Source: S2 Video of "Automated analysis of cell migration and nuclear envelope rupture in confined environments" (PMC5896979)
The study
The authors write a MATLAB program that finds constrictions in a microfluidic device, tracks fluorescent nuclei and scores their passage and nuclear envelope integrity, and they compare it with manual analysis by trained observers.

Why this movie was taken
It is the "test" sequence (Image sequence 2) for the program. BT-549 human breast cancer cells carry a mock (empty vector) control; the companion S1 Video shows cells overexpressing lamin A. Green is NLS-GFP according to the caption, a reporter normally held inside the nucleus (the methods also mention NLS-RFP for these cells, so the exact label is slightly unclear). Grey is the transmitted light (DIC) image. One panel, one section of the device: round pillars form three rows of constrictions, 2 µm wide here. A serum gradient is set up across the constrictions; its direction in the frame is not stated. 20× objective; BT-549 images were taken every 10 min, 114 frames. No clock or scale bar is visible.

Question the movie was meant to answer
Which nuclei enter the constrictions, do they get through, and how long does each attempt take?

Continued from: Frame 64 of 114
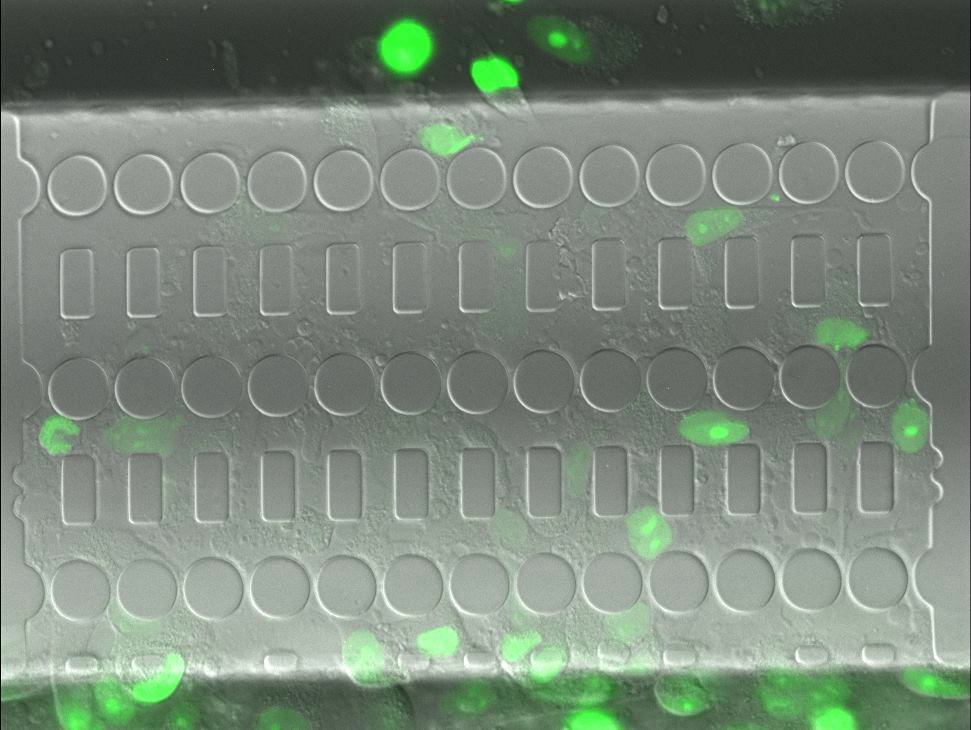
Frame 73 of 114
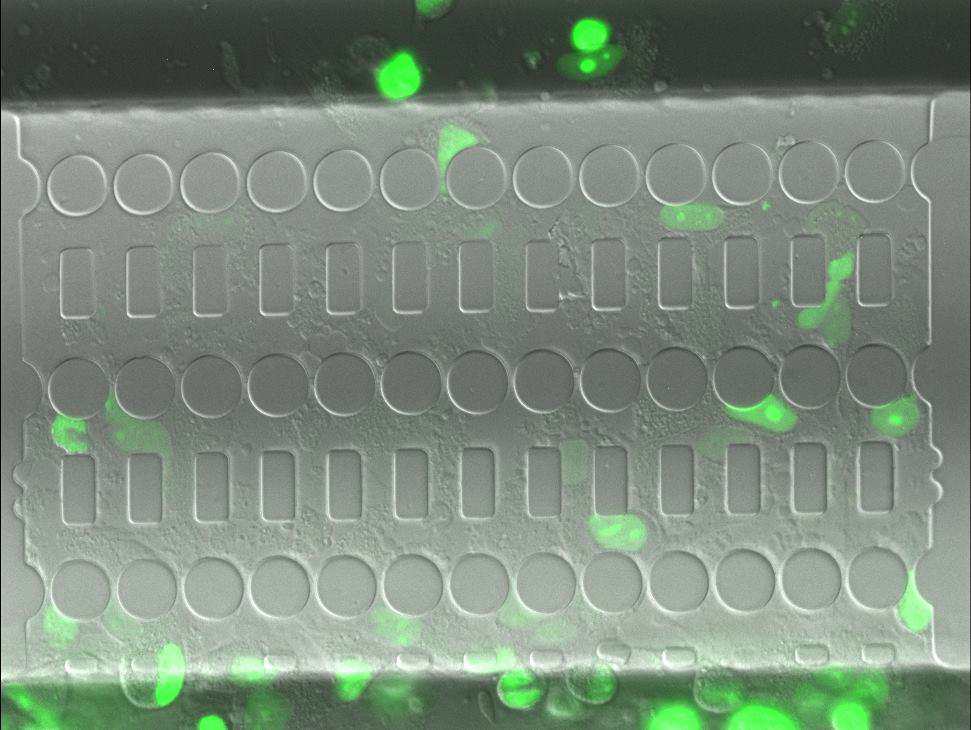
The middle row is crossed a second time, but another nucleus shows that even an hourglass shape can reverse. Near the right wall, the pale neighbour threads its gap and emerges within about 20-40 minutes, leaving no nuclear signal below. This supports reading the earlier dim signal as a separate nucleus. The bright nucleus ahead turns between the posts and stretches into a lobed, waisted shape, so the wider passages also deform it.

On the left, the pale nucleus swells beyond its gap, becoming an hourglass, then thins there and is back below within 20 minutes, before aiming a new tip at the gap. Being about halfway therefore does not guarantee completion, as I had suggested; probably rear-side pulling or lost traction ahead lets it recoil.

The repeatedly crossing nucleus abandons one gap, then holds a strand in the next for about 40 minutes while its bulk stays outside and its reporter remains. At the bottom row, a new nucleus wedges beside the side wall. In the channel, the labelled sphere becomes more compact, with no clear division.

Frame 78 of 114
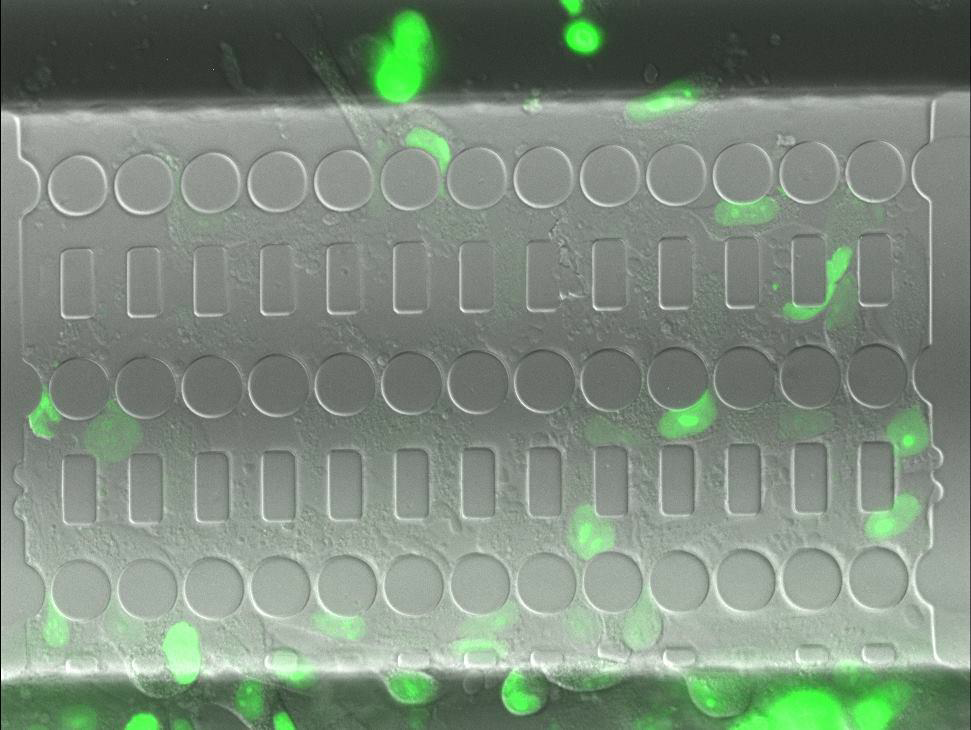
Success depends on geometry and sustained pull as much as on reaching a gap. Beside the right wall, the nucleus wedged at the bottom row becomes an hourglass within 10 minutes, is through 10 minutes later, then glides up along the last post with its reporter retained, so no lasting rupture is evident.

The repeatedly crossing nucleus instead loses the strand it had held: the tip slips out, the nucleus bends sideways and rounds, then twice re-inserts a tip into the same gap. Probably its cell cannot keep enough grip beyond the constriction.

At the middle row, one bright nucleus briefly drapes beneath a pillar in two lobes, gathers on one side and probes the next gap without entering. The pale nucleus rounds up, abandoning its attempt, while the long-static notched one slides to the wall and narrows there.

Deeper in, the bright nucleus stays bent around a post, stretched between two arms. In the channel, the sphere's doubled outline comes from a second cell arriving, not division.

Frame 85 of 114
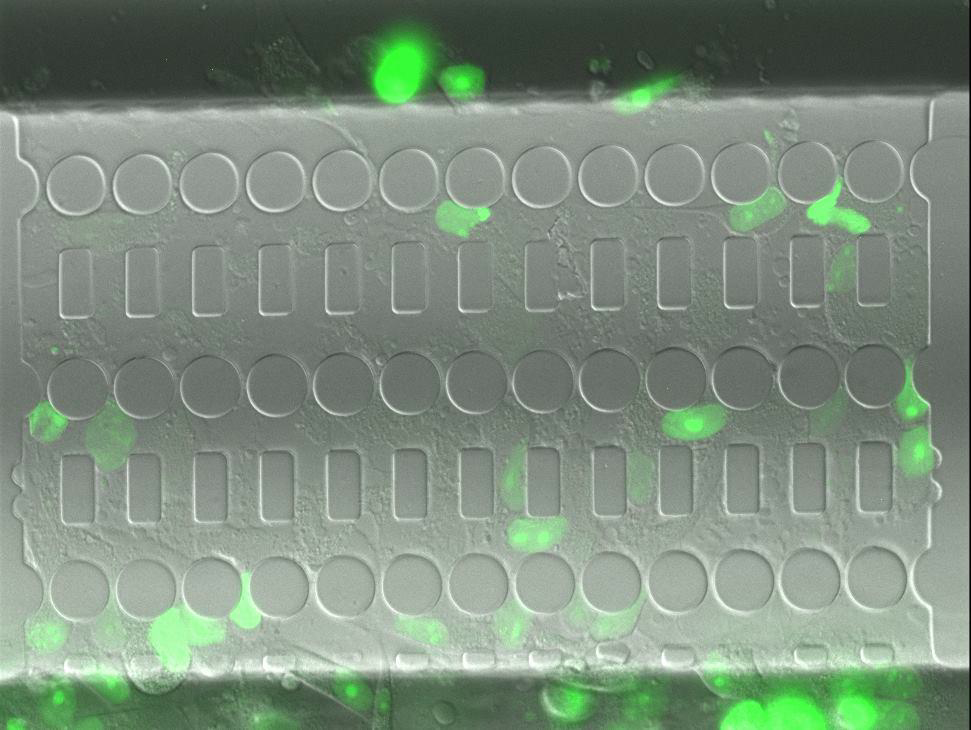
Repeated failure does not exhaust a cell's ability to cross. The repeatedly crossing nucleus, whose cell I thought could not keep its grip beyond the gap, draws its inserted tip partly back, then extends it again and within about 20 minutes becomes an hourglass; 10 minutes later it lies wholly inside the top row. It keeps its reporter and a bright side knob, so no large lasting rupture shows. Traction was probably intermittent rather than inadequate.

Near the right wall, the nucleus bent around a post draws its lower arm through, reaches the top row and wedges a tip there, still kinked. A labelled speck that stayed near it may be a micronucleus or debris.

Against that wall, the nucleus with one bright nucleolus now threads a strand into the middle row, while its follower closes in behind. The bright mid-row nucleus withdraws its tip, and the nucleus at the left wall rounds up.

At the bottom row, a pale nucleus tapers into a gap and is inside within about 20 minutes, then turns up between the posts. Bright newcomers from the channel crowd together, one with a tip already in a gap.

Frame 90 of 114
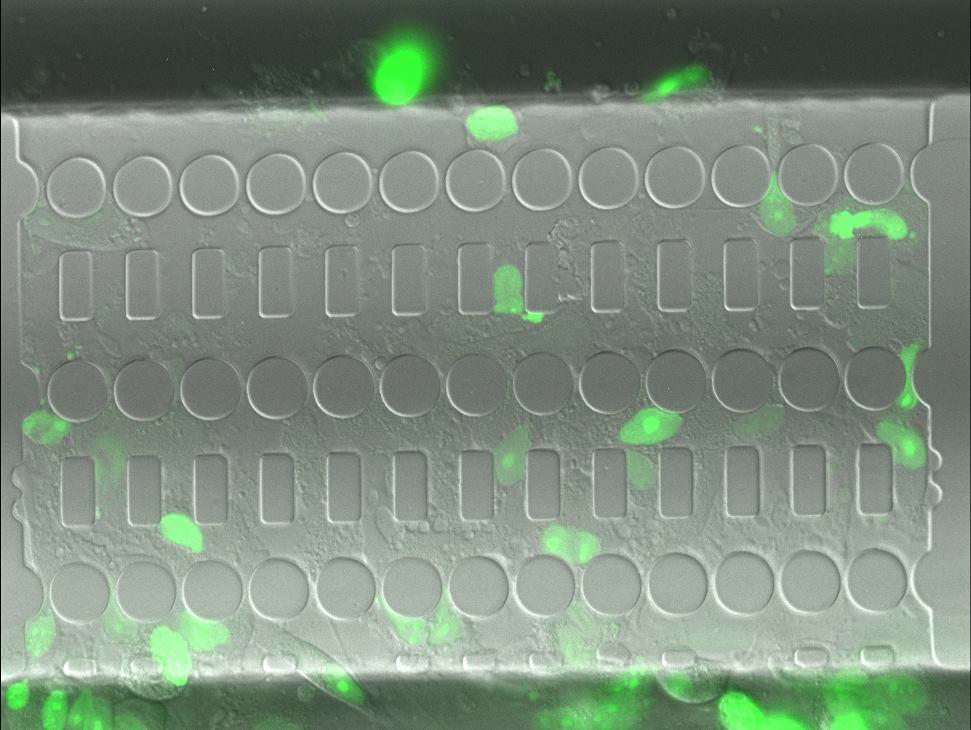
Crossing speed again varies widely, even among cells facing the same gap width. At the bottom row, the bright newcomer with its tip in a gap becomes an hourglass within 10 minutes, is inside 10 minutes later, then slides sideways with its reporter retained. By contrast, the nucleus at the right wall needs about 50 minutes to turn its middle-row strand into a thin hourglass, with material beyond the gap but passage incomplete; its follower swings aside.

Below the middle row on the left, the pale nucleus that had rounded up loses its outline within 10 minutes, and its NLS-GFP spreads faintly through the surrounding cell. Its envelope has opened. It is resting outside a gap when this happens, so entry into mitosis is at least as likely as a squeezing rupture.

The repeatedly crossing nucleus goes deeper, rotating lengthwise between the posts, while its knob shifts from the side to the leading, inward end, as a soft protrusion dragged by local forces might.

At the top row, the kinked nucleus loses its tip and lies across the post, while a dimmer neighbour is drawn into a teardrop. A faintly labelled process extends beyond that neighbour's gap, suggesting pulling from ahead. A channel cell also returns toward this row.

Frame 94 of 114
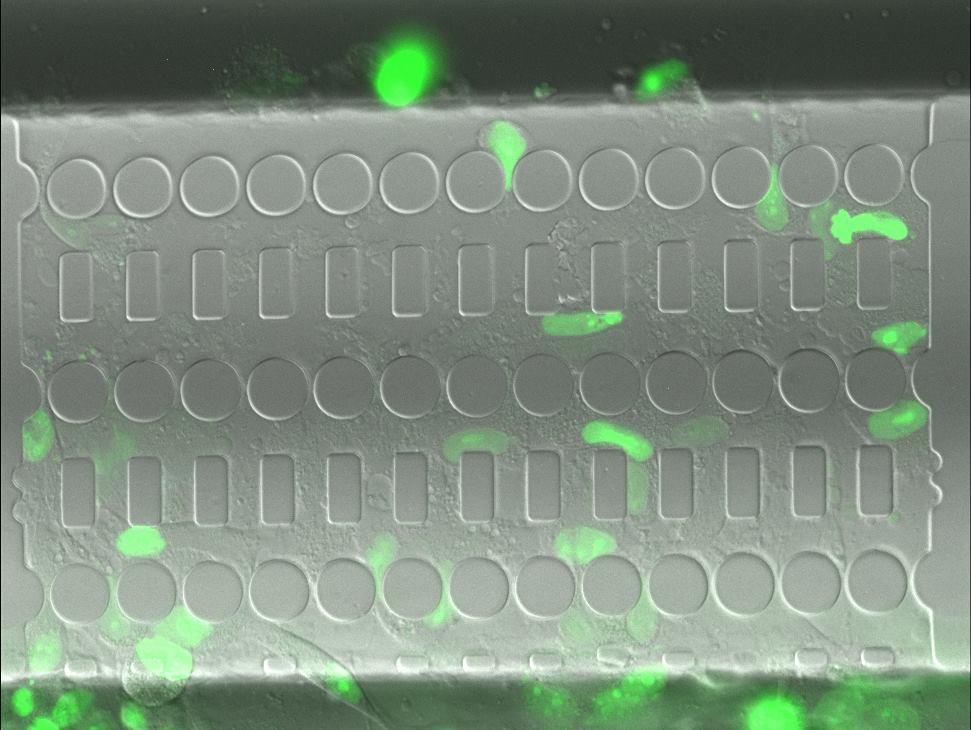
The nucleus at the right wall shows where the resistance lies: after about 50 minutes of slow entry through the middle row, it finishes within the next 10-20 minutes. It comes to rest beyond the gap with its nucleolus bright and its NLS-GFP retained, and its follower now turns one end toward the same opening.

At the bottom row, a paler nucleus threads a gap and pushes a bulb inside within about 20 minutes, while its neighbour works a tip into the next gap. The cell that returned from the channel reshapes into a teardrop and inserts a tip inward through the top row. Opposite traffic persists: the dimmer teardrop stays wedged pointing outward for 40 minutes, its process still extended, so probable pulling has not overcome resistance.

The repeatedly crossing nucleus swings across beneath the posts within 10 minutes, its knob on the right-wall end. It may be surveying the middle row, but it has not entered a gap.

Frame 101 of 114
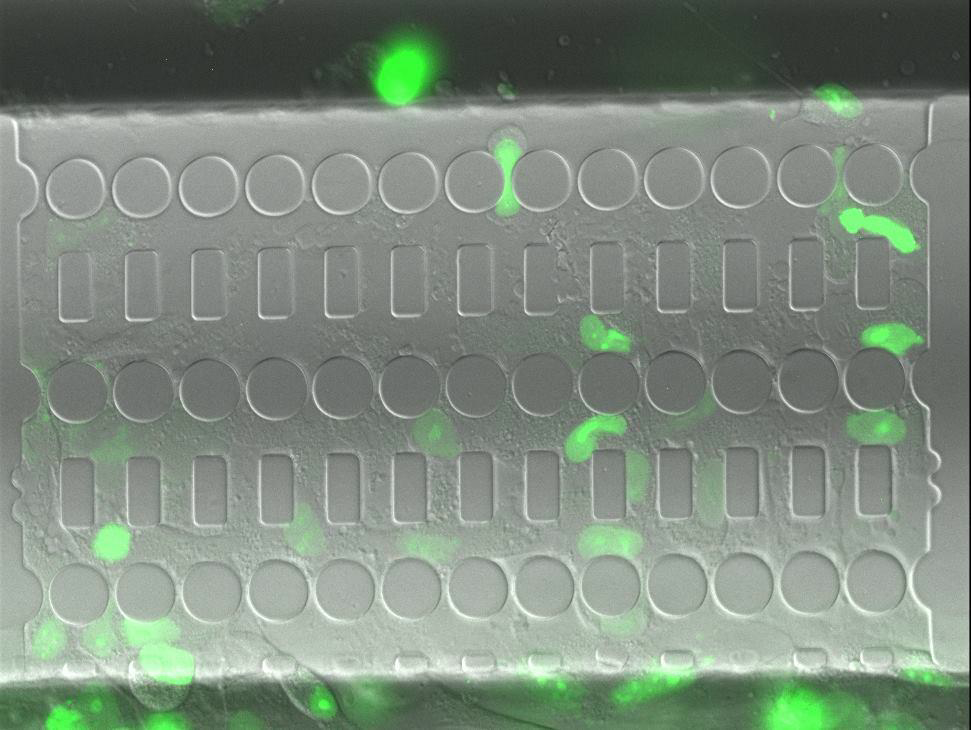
The clearest loss of nuclear integrity so far comes at the left wall. The long-notched nucleus, resting at the middle-row gap, keeps a steady reporter level, then within 10 minutes its nuclear signal drops while a similar total spreads through cytoplasm on both sides of the gap. Release through an opened envelope explains this; bleaching would not conserve the total. Within an hour over nine-tenths of the nuclear signal is gone. Rupture at the gap is likely, but entry into mitosis or cell death could look similar at first. The pale neighbour's reporter also remains dispersed.

At the top row, the dim teardrop stuck pointing outward moves most of its bulk across within 20 minutes, frees its tail by 30 and glides along the channel edge, still holding its NLS-GFP. A dim neighbour threads a strand into the next gap but has not passed. The cell returning from the channel takes the full 70 minutes to turn its inserted tip into an hourglass. Its rounded body still sits outside, so contraction behind the nucleus may be pushing it in.

At the bottom row, the paler nucleus and its neighbour are both inside within about 20 minutes. The repeatedly crossing nucleus shows a dim, ragged patch beyond its knob, then folds into two unequal lobes; the patch could be brief leakage or a thin bleb.

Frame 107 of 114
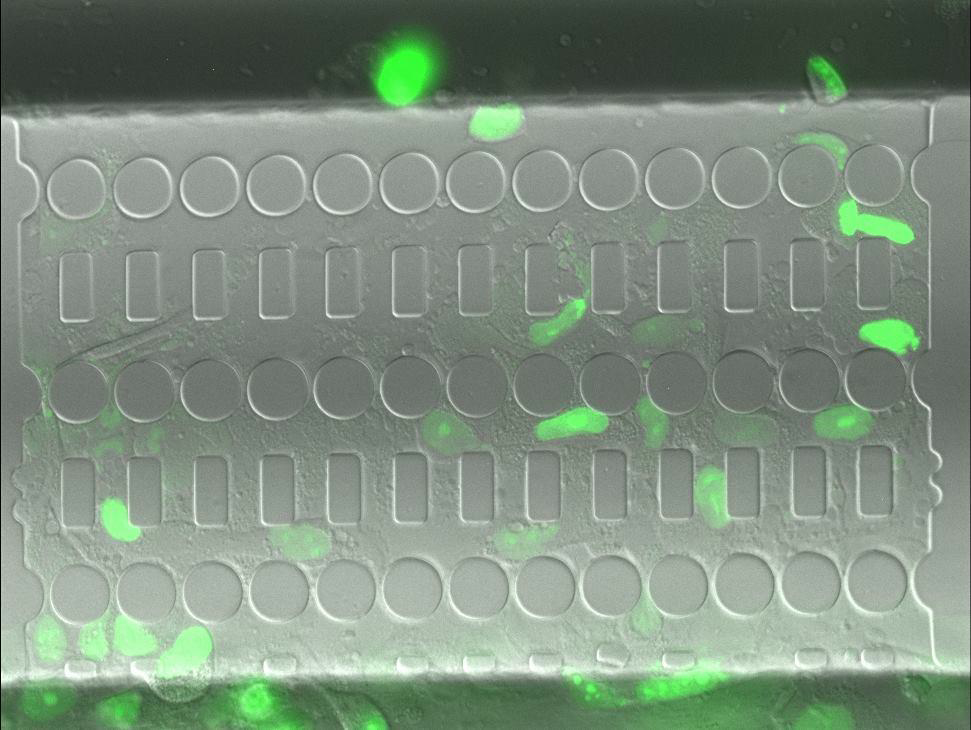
Holding an hourglass shape for a long time still does not commit a nucleus. At the top row, the cell returning from the channel keeps its nucleus in the gap for 10-20 minutes, then the inner lobe empties outward and the whole nucleus is outside within about 20 more. I had suggested that its rounded outer body was pushing the nucleus in, but that body more likely pulled it back, helped by elastic recoil.

Below the middle row on the left, the pale cell whose reporter had been dispersed for about three hours forms three small, compact bodies within 10 minutes. Importing nuclei appear to be rebuilding, which fits the end of a slow mitosis, perhaps with more than two products, better than repair of one ruptured nucleus. In confined HeLa cells, mitosis is delayed and divisions into three to five daughters are common (PMC3382600). The left-wall nucleus does not recover its signal.

Near the right wall, the dim top-row nucleus gets through outward, moving most of its bulk over about 30 minutes and then curling around the pillar. Another very dim nucleus slips inward through the middle row within about 20 minutes, leaving a small speck at the gap.

The repeatedly crossing nucleus stretches back between the posts toward the top row. Faint reporter extends ahead of its bright tip, possibly leaked NLS-GFP or a thin bleb, but the nucleus retains most of its signal.

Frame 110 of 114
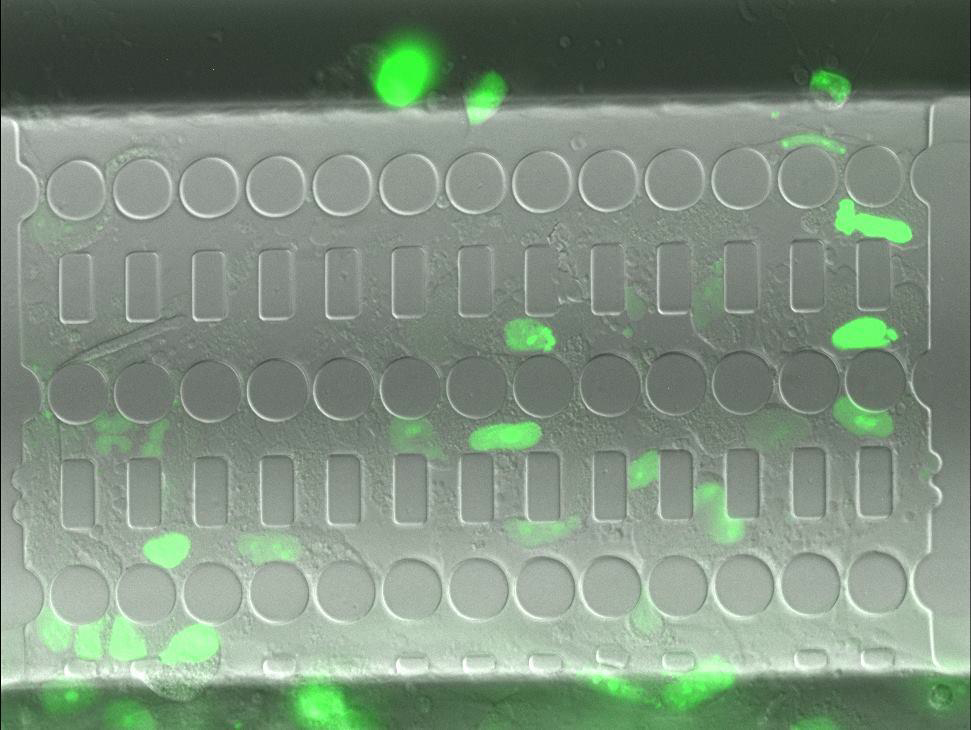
Over these 30 minutes no nucleus clearly completes a passage; the cells mostly reposition. Below the middle row on the left, the new compact bodies fill with NLS-GFP, and together they regain most of the signal their parent nucleus held before it dispersed. Envelopes that import and hold the reporter have therefore re-formed. The bodies stay in two groups, one multilobed and one elongated, as expected from an uneven division, although I cannot see chromosomes or cell boundaries well enough to prove it.

The repeatedly crossing nucleus abandons its climb between the posts. Faint reporter ahead of its tip shrinks to specks within 10 minutes and is then gone, while the stretched nucleus shortens into a compact body with its knob still bright. Its cell has probably retracted a process, letting the nucleus recoil; re-import of a little leaked NLS-GFP is also possible.

At the middle row, a pale nucleus loses its tip from a gap and slips back between the posts, while the right-wall follower, which I said had abandoned its approach, again tapers toward the opening. Two very dim nuclei pass between posts in opposite directions, again fitting weak serum guidance. The returning cell heads back into the channel, and the curled top-row nucleus flattens along its pillar. The bottom-left cluster waits without entering.

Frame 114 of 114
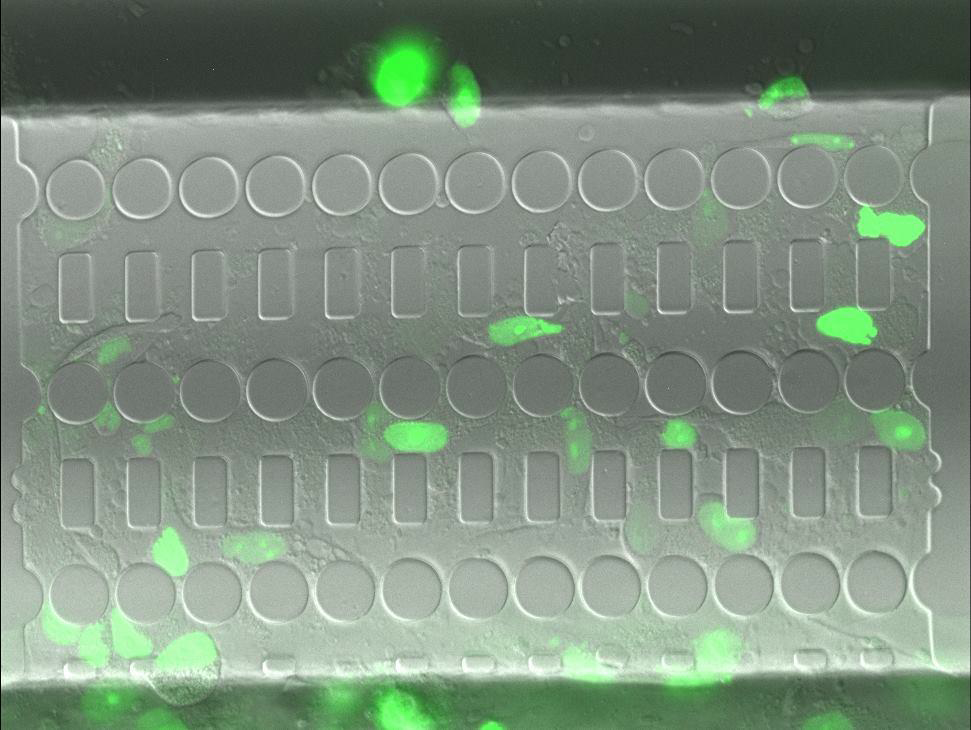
A newly formed nucleus makes the last clear passage. Below the middle row on the left, one lobe of the multilobed group tapers into the gap and, within about 20 minutes, lies compact beyond it, while another body stays below and the elongated partner remains to one side. The lobes were therefore separable, either as sister nuclei or as pieces pulled apart. The left-wall nucleus has regained no signal about three hours after losing it.

Between the upper posts, a dim nucleus slides to the top row and puts a tip in a gap. Its thin rear process is taut for about 20 minutes, slackens and curls, then disappears as the nucleus reaches the gap, so rear adhesion probably released as the front pulled.

At the bottom row, a very dim nucleus crosses inward within about 20-30 minutes. Another pale nucleus climbs between the lower posts and brings a tip to a middle-row gap.

The repeatedly crossing nucleus stretches sideways, its knobbed end tapered, without entering a gap. The right-wall follower rounds up and slides toward the wall. The nucleus that crossed ahead of it now holds over twice the reporter it had soon after its passage, and is larger, so its envelope stays a working barrier. Several attempts are unfinished when recording stops.

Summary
BT-549 cells migrate by drawing their nuclei, probably with actomyosin force, through 2 µm gaps that the lamina and chromatin resist. Over about 18.8 h they move both ways, so any serum bias looks weak. One top-row nucleus needs about three hours to pass, while two neighbours clear within the same first 3.2 h. Bottom-row nuclei cross inward by about 6.7 h, and the middle row is first crossed at about 10.5 h. Tip insertion often takes 20–50 minutes, and the final half usually 10–20, as expected if resistance peaks before the widest part passes. Yet even hourglass nuclei sometimes recoil, at about 12 and 17.5 h. One nucleus crosses the top row six times, the last at about 14 h, then wanders between rows. Most nuclei keep their NLS-GFP while squeezing, and one more than doubles it after crossing. Two cells by the left wall are exceptions. One releases its reporter at about 14.7 h and rebuilds several small nuclei three hours later, probably after mitosis. The other loses nearly all its nuclear signal from about 15.8 h and does not recover, probably through rupture. Several attempts are unfinished at the end.

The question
The movie answers this partly. Bright nuclei can be classed as passing, retreating or unresolved. Clear passages include the long-caught top-row nucleus (frames 1–20), the bottom-row pair (35–41), the first middle-row crossing (58–64) and the right-wall nucleus, about 50 minutes entering and 10–20 finishing (85–94). Clear failures include the left middle-row nucleus (64–73) and the cell returning from the channel (94–107), which had each formed an hourglass. Attempts range from about 20 minutes to about three hours. Durations are uncertain by about 10 minutes at each end, attempts under way at frames 1 and 114 are cut off, and dim nuclei are hard to follow. The brightest nuclei saturate the image, so small losses of reporter from them would be hidden. I made no complete count.

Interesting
1. One nucleus crosses the top row six times (frames 14–84), and from its second passage, at about 4.7 h, it carries a bright knob that both leads and trails. Its cell may repolarise often, or squeezing may have softened the nucleus and raised a persistent bleb or attached micronucleus. The crossings are fairly certain, given the 10-minute gaps in tracking; the causes are not. Faster imaging with a polarity marker, and DNA, lamin A and lamin B1 markers for the knob, would test this.

2. Hourglass nuclei can reverse after material has passed the gap (frames 64–73 and 101–107). Rear contraction or lost front adhesion may overcome forward pull. The reversals are clear; the mechanism is a guess. Imaging myosin and adhesions, then ablating front or rear actomyosin, would separate these.

3. Two neighbouring left-wall nuclei release NLS-GFP, each within 10–20 minutes, but with different outcomes. The pale one recovers its signal in several bodies after three hours (frames 89–110), as after a slow, uneven division; delayed, multi-daughter mitosis is known in confined HeLa cells (PMC3382600). The notched one (from frame 96) never regains it. The releases are clear; mitosis, rupture and death are interpretations. A chromatin marker with a cGAS rupture reporter would tell them apart.

